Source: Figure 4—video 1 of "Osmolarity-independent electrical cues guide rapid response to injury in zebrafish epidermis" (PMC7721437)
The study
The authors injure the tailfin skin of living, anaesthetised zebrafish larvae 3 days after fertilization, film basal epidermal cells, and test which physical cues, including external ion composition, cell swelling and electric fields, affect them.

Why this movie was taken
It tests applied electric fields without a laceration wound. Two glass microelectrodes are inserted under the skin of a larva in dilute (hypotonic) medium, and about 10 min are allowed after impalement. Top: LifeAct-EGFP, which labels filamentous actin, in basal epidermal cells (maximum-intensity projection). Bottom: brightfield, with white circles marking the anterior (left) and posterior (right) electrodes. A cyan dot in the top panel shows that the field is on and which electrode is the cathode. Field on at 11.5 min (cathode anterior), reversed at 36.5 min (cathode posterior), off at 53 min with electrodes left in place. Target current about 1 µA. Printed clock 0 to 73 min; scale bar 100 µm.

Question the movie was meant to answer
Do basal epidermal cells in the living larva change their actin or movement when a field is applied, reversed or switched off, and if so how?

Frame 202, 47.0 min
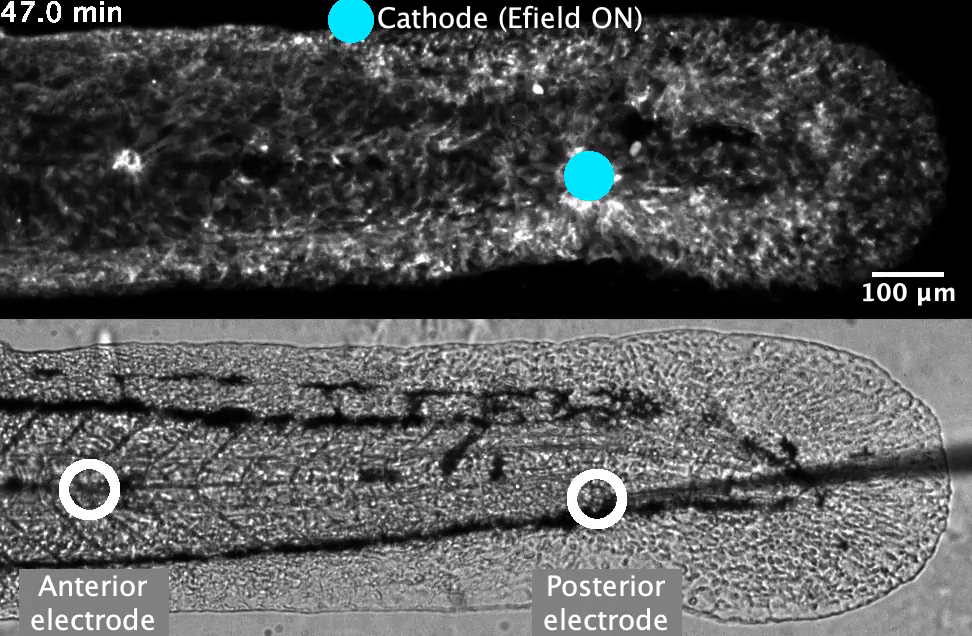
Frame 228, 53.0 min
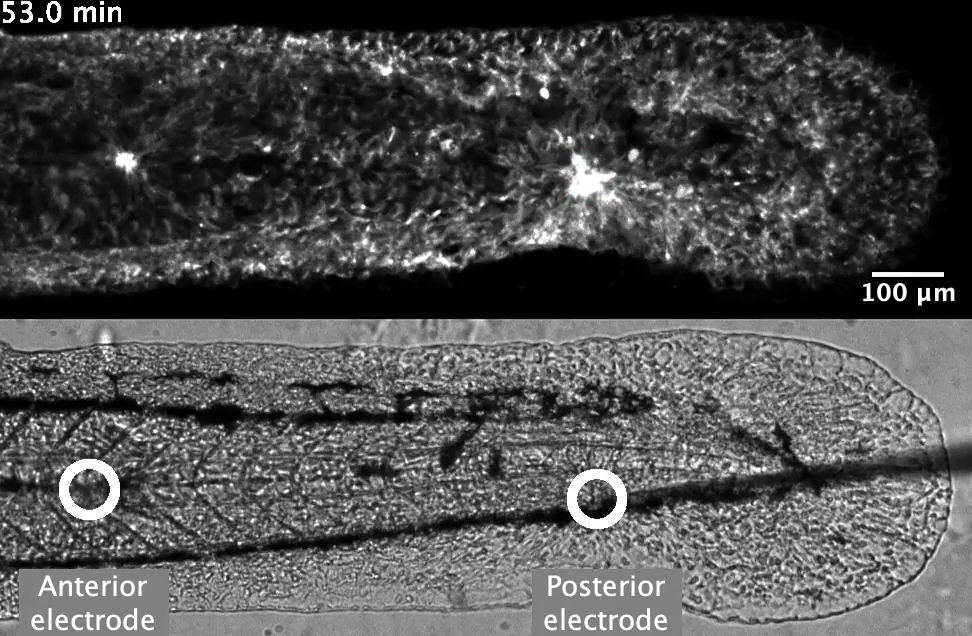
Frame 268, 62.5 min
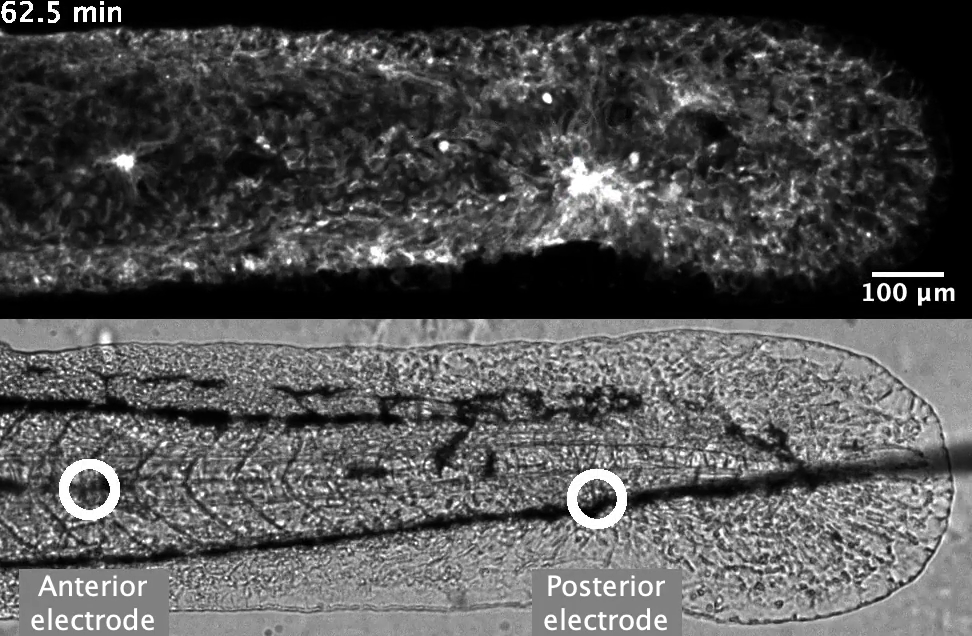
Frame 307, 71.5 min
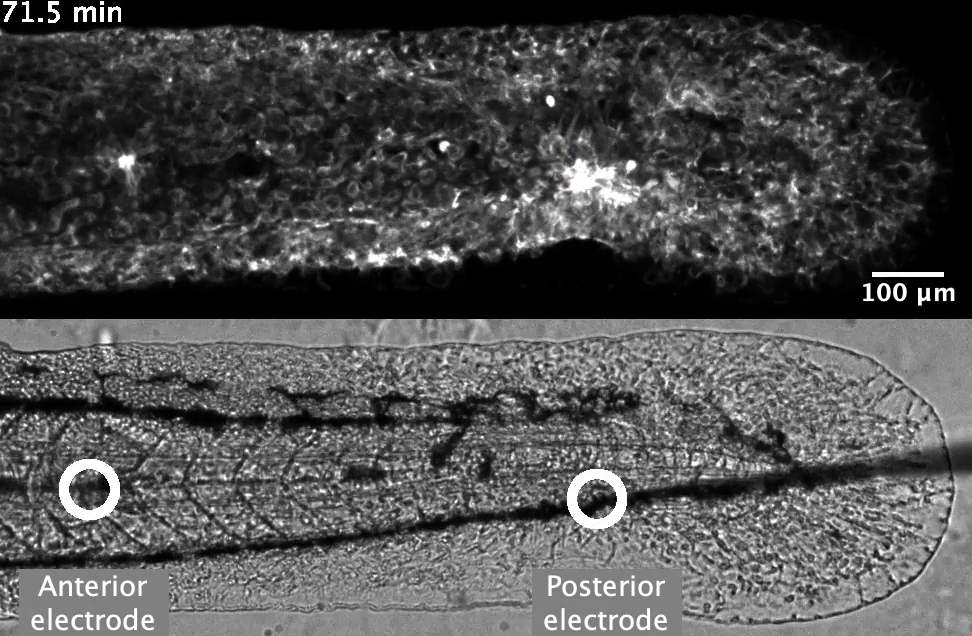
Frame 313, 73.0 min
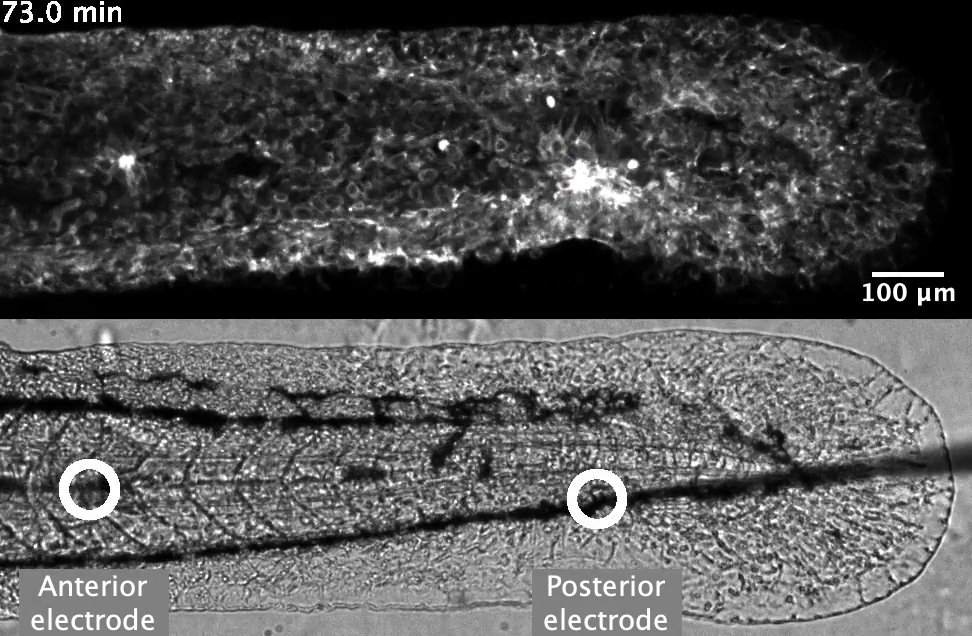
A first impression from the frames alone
Convergence spreads outward and stops last in the most distant cells. Earlier measurements show travel starting near the cathode, reaching the anterior flank later and peaking there just after switch-off, while near cells stop within about 5 min and distant ones over 10-15 min. Inference: a purely local field response would be expected to fade everywhere after current ends, so cells may pull or recruit neighbours. Slower polarity decay in weaker fields, or elastic relaxation of the sheet, could also produce this order.

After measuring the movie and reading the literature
Skin far from the electrode moves, stops late
In one young fish, after an electric current was reversed, skin cells near the front electrode joined the backward movement about ten minutes after cells near the rear electrode and kept moving for more than ten minutes after the current was off, while most of the sheet between them slowed together.

What cannot be decided comes first: no cut, adhesion change or moved electrode exists, so the cause is untested, and the movie is one larva with one reversal and one switch-off.

Between the electrodes the reported order is real. After reversal, skin beside the posterior cathode is at half its peak speed by about 40 min, the middle flank by about 43 and the anterior zone by about 50. After the current is cut at 53 min, speed halves in about 4 min near the cathode and about 16 min in the anterior zone; all four dorsal fin bands follow the same order. Raw velocities and tracker-free streaks also show the late anterior motion, although a change in body drift near 50 min inflates the anterior start.

It is not a general outward spread. Decay time is flat, 5-7 min, in 9 of 9 bins over the posterior two-thirds of the gap and 12-32 min in 6 of 6 anterior bins, without ordering among those six. Anterior cells start almost together. Posterior of the cathode, farther cells stop no later than near ones, and the ventral strip does not show the order clearly.

The anterior cells had something else to do first. At 40-43 min they were still moving anteriorly, converging on the anterior electrode, where a bright actin aster grew. A published kymograph, probably of another larva, also shows anterior motion lingering near the former cathode and a later start away from the new one, but only a short, weak late fade. In the wound movie the farthest cells did not stop last.

Why motion outlasts the current is open. The sheet lengthens with field on and shortens afterwards, as elastic catch-up would give, but late crawling would give the same map. By eye, far cells keep posterior-facing actin crescents at 55-63 min; two automated scores failed to confirm this. Motion beyond the anode hints at recruitment, but the drift correction there is uncertain. I favour cue competition with slow local turnaround (50%), then elastic relaxation (35%), then recruitment (15%).

The paper plots part of this in Fig. 4D without discussing it in the passages read. Position-dependent behaviour after electrotaxis is known in cultured sheets (PMC8962779); what remains new is an in vivo case around point electrodes.

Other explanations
1. Passive viscoelastic catch-up (about 35%). For: dVx/dx over x200-500 is +0.004/min during the field and -0.001 to -0.002/min from 55 min; x=200 moves 3.8 um with field on, 20.4 after; x=530 32.8, then 12.4. Against: flat decay from x290-530 and abrupt anterior start. The strain signs follow from the same velocities and cannot separate passive from active motion.
2. Active recruitment by neighbours, the finding's idea (about 15%). For: motion at x0-60 outside the electrode pair, drift-corrected 0.43-0.92 um/min after 54 min. Against: raw values there start at 0.05-0.25 at 54-58 min and drift may be over-corrected by up to 0.4 um/min; anterior onset is simultaneous; no later stop posterior of the cathode; no cut or adhesion test.
3. Slower polarity decay in weaker field: poor as stated, since the slow zone adjoins the other electrode, where field should be strong again (inference; leakage unmeasured).
4. Artefact: repeated frames removed; drift contributes to the size of the anterior onset but not the late motion. Crowding and saturation at the cathode may hasten stopping in the very nearest cells.

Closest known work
Nearest opened: PMC8962779. In cultured epithelial sheets, response after the field ends depends on position: edges equilibrate or recoil in about 30 min, the bulk keeps directional memory for hours, linked to tissue mechanics; it cites 15-60 min persistence in single cells. Left as new: the same kind of position-dependent stopping in a living larva's intact skin, arranged around two point electrodes, over minutes, in one animal.
PMC10925272 (opened): models tissue regions as competing endogenous and electrical cues, close to my preferred explanation. PMC11186957 (opened): models bulk speed after switch-off as exponential decay.
PMC9523412 (propagation of electrotactic motility in large sheets): only seen in a reference list; could not be opened and may hold the onset half.
PMC7721437 (opened): wound migration speed travels outward at about 40 um/min.

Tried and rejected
Two curvature-based polarity scores for actin crescents: inconsistent between regions and with each other, not used. One steady wave speed: rejected, because x110-200 starts together. General outward spread in all directions: rejected, because cells posterior of the cathode at 110-200 um stop no later than those at 40-110 um. Drift as the whole cause: rejected by raw velocities and streak images, though it inflates the anterior onset. Wound movie as stop-order comparison: did not support it; near cells fall from 9 to about 0 um/min by 17-19 min, middle bands keep 0.5-0.9, but the farthest band stops by 10-12 min; no drift correction, field only about 230 um wide.

